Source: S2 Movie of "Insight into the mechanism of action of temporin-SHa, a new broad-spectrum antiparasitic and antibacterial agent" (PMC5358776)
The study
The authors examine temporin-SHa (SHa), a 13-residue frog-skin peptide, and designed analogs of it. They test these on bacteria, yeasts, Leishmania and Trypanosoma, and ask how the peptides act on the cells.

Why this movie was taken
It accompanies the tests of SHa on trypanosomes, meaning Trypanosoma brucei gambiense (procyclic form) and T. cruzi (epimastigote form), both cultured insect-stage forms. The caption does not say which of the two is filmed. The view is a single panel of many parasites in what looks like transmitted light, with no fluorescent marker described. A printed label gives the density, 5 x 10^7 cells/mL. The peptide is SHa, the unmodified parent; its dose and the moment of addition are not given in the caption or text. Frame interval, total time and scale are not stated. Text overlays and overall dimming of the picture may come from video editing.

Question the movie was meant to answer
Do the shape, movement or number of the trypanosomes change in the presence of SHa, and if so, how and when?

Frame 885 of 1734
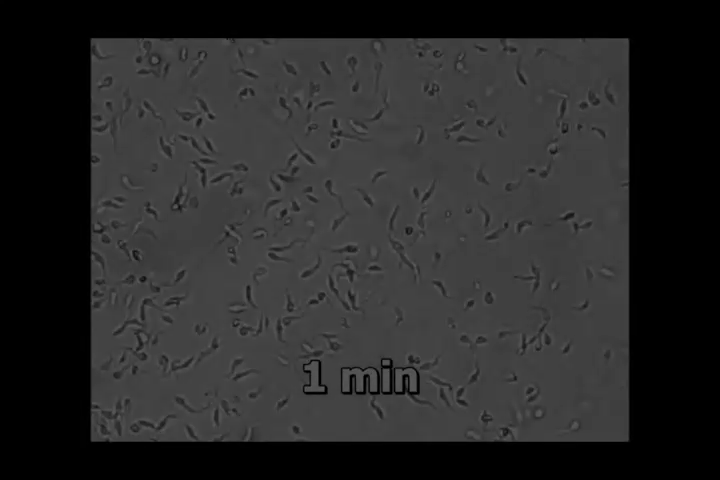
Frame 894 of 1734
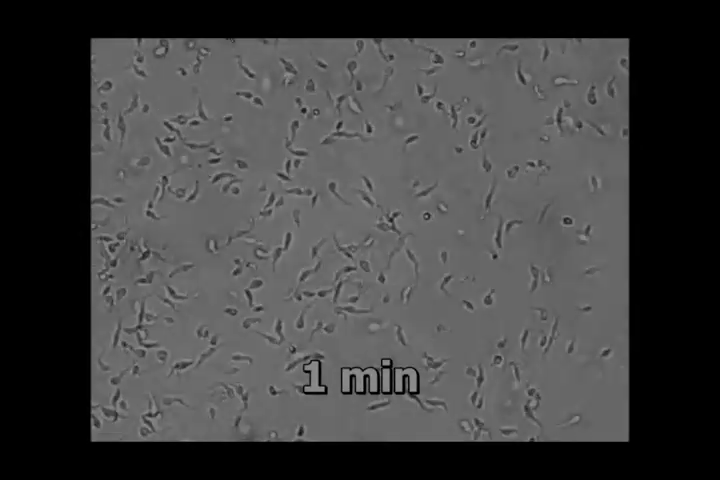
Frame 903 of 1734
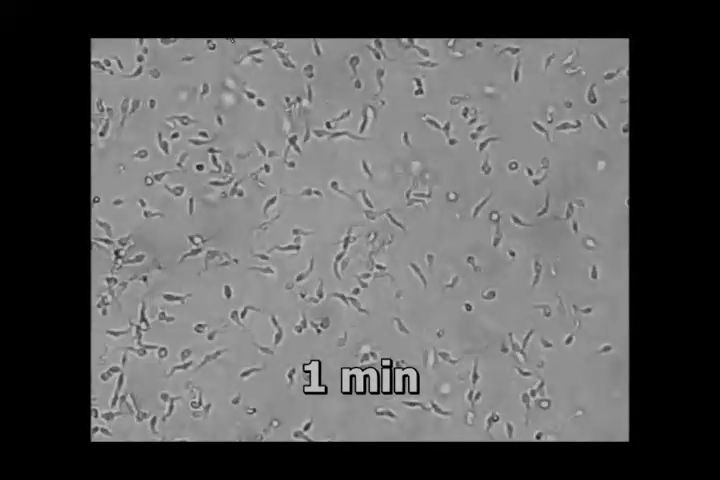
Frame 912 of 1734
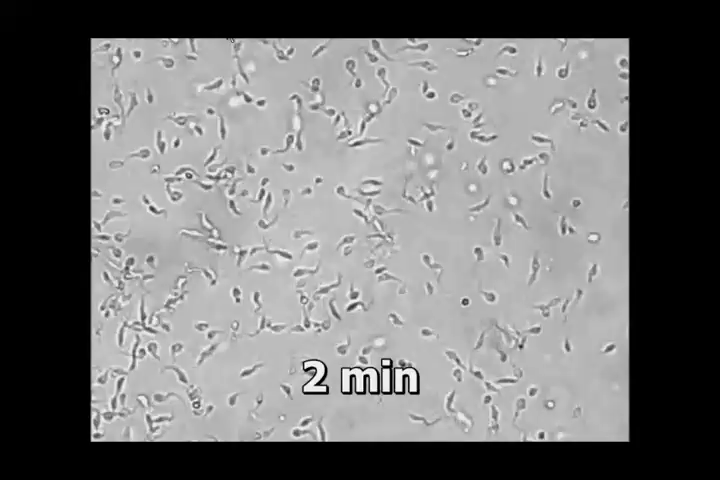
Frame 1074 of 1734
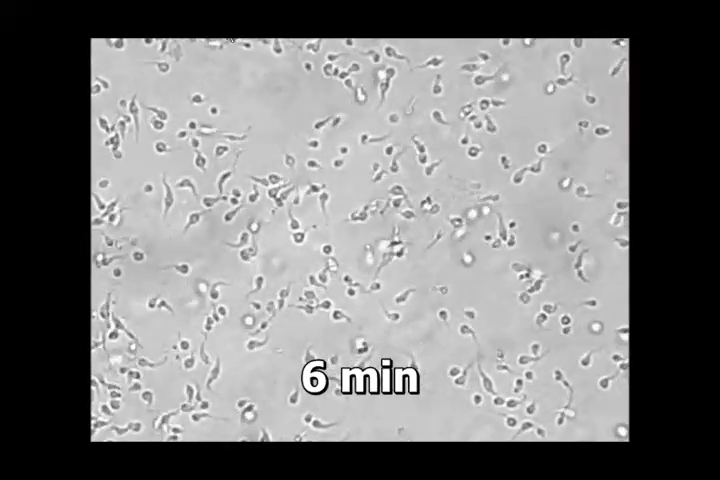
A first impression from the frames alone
Shortening and rounding are under way by 1 min, while much of the population still moves. Seen: the slender fraction is about 40% at the 1 min label against about 70% in the control, and tadpole forms are present while clusters still rearrange. Widespread stalling comes later, at about 4 to 8 min. Known: the subpellicular microtubule corset is normally very stable and helps hold the elongated form. Inference: such early shape change in motile cells suggests a fast action on the cortex (calcium entry, altered membrane tension, or microtubule detachment) rather than simple loss of ATP.

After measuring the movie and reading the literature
Parasites shorten early while the population still moves
In the first filmed minute after a frog-skin peptide was added, only about 40% of the Chagas parasites were still slender (75% before), while the population as a whole kept moving; whether the rounded cells themselves still swim could not be shown.

First, what failed. The inference needs the same cells to be rounded and still motile. Matching individual objects over 5 s, long moves by round objects were 12 of 109 at 1 min and 9 of 151 at 2 min, against 7 of 124 by chance. Round objects also held position more than slender ones: 54 of 211 against 31 of 237 at 2 min, and 245 of 373 against 47 of 117 at 8 min. In the L. infantum movie 98 of 186 round objects already held still at 1 min, against 9 of 48 slender ones. Rounding and stalling are thus linked. Mock addition, calcium removal, tubulin staining and ATP measurement cannot be done from a movie.

What stands is the population-level observation. The film shows T. cruzi and 50 uM SHa. Slender objects were 75% of 904 in the control and 72% of 1369 in the equally dimmed fade-out, but 41% of 661 at the 1-min label and 8% of 1639 by 14 min. Bodies widened as they shortened, even in objects still slender, and never recovered. Tilt or poor settling alone would not do that. Full tadpoles were only 9% at 1 min.

Movement faded more slowly. Each label lasts 36 frames, so three frames are 5 s. Objects holding position rose from 56 of 666 at 1 min to 309 of 681 at 6 min and 496 of 701 at 14 min. There was no bulk flow. However, the 1-min image changed even faster than the control, so loose cells drifting after mixing may contribute.

The 1-min stamp is not a firm time. The later decline extrapolates back to only 39% slender at time zero, so much happened off camera, or the clock started late. Early rounding repeats in the one other movie: 66% slender in control, 15% at 1 min.

The best explanation is rapid but uneven membrane damage. At this dose SHa depolarizes T. cruzi within minutes (Fig 7D), the IC50 is 17 uM, and the paper shows distorted T. cruzi after 30 min of the analog. The causal link is inferred. Cell-by-cell energy loss, calcium entry and microtubule detachment remain untested, so the proposed cortex mechanism cannot be judged.

The source paper is the nearest known work; beyond it, only the time course of counts is new. A related peptide study in T. brucei reports early motility change without bursting. This is a modest new case of a familiar effect.

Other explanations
1) Rounded cells stay motile for minutes (shape loss truly separate from motility loss): 0.2. For: 157/211 round objects not in place at 2 min, and matched round objects shift a median 2.0-3.2 px at 1-2 min against 1.0 px late. Against: long displacements near chance, round cells stall more than slender, and S1 round cells largely hold still. 2) Tilted or unsettled cells after mixing: alone 0.07, contributing at 1 min 0.4. For: no mock control, new field, more reshuffling than control. Against: widening even of still-slender bodies, no recovery with settling. 3) Label clock starts late or an off-camera fast phase: contributes, 0.4. The later decline, 0.126 per min, back-extrapolates to 0.39 at time zero and reaches control only at -5.2 min. 4) Dimming artefact: 0.03; dimmed control 72% slender. 5) Early movement is random drift of loose cells: 0.15; no bulk flow, but individual drift is not excluded. 6) Colloid-osmotic swelling as main cause of rounding: 0.2; length x width squared about 470 control, 430 at 1 min, 560 at 14 min, so large swelling is not seen, but pixels are coarse. 7) Calcium entry or microtubule detachment as primary event: 0.12; not testable here. 8) ATP loss cell by cell, each cell rounding as it stalls: 0.2; not excluded, because rounding and stalling are associated.

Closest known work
Nearest: PMC5358776 (opened; source): same peptide, species and dose for depolarization in minutes, abnormal shape by AFM at 30 min with the analog, and this movie. Left as new: only the numbers, i.e. shape and hold-position counts per labelled minute. PMC3436892 (opened): small hydrophobic peptides on bloodstream T. brucei, hyperactive then constricted motility, membrane rigidified without osmotic swelling or bursting; differs in species, stage and peptide, no rounding series in passages read. PMC12139317 (opened): frog peptide CZS-5 on T. cruzi epimastigotes, leakage and metabolomics at 2-4 h; no minute-scale shape data in passages read. PMC12162945 (opened): Hecate on T. cruzi and Leishmania; no matching passages. PMC6272152 and PMC7555312 (opened): temporins and Leishmania; no early shape series in passages read. PMC8282336 (abstract only): T. cruzi mechanosensitive channel; a lead only.

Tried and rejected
My first version said shape change leads movement loss and that round cells still move; single-object matching did not support the second part, so it was withdrawn. Raw frame differences between control and treated clips were rejected because the treated clip runs at 36 frames per labelled minute and crossfades after about frame 1360 to a much slower clip. Dimming and bulk flow were rejected. Failed runs: a check no output, checks script errors; redone. The minimum-intensity column in a check was invalid, and S1 label detection in a check unreliable; neither was used. Not runnable: mock addition, calcium-free medium, tubulin staining, ATP assay, continuous filming through addition.

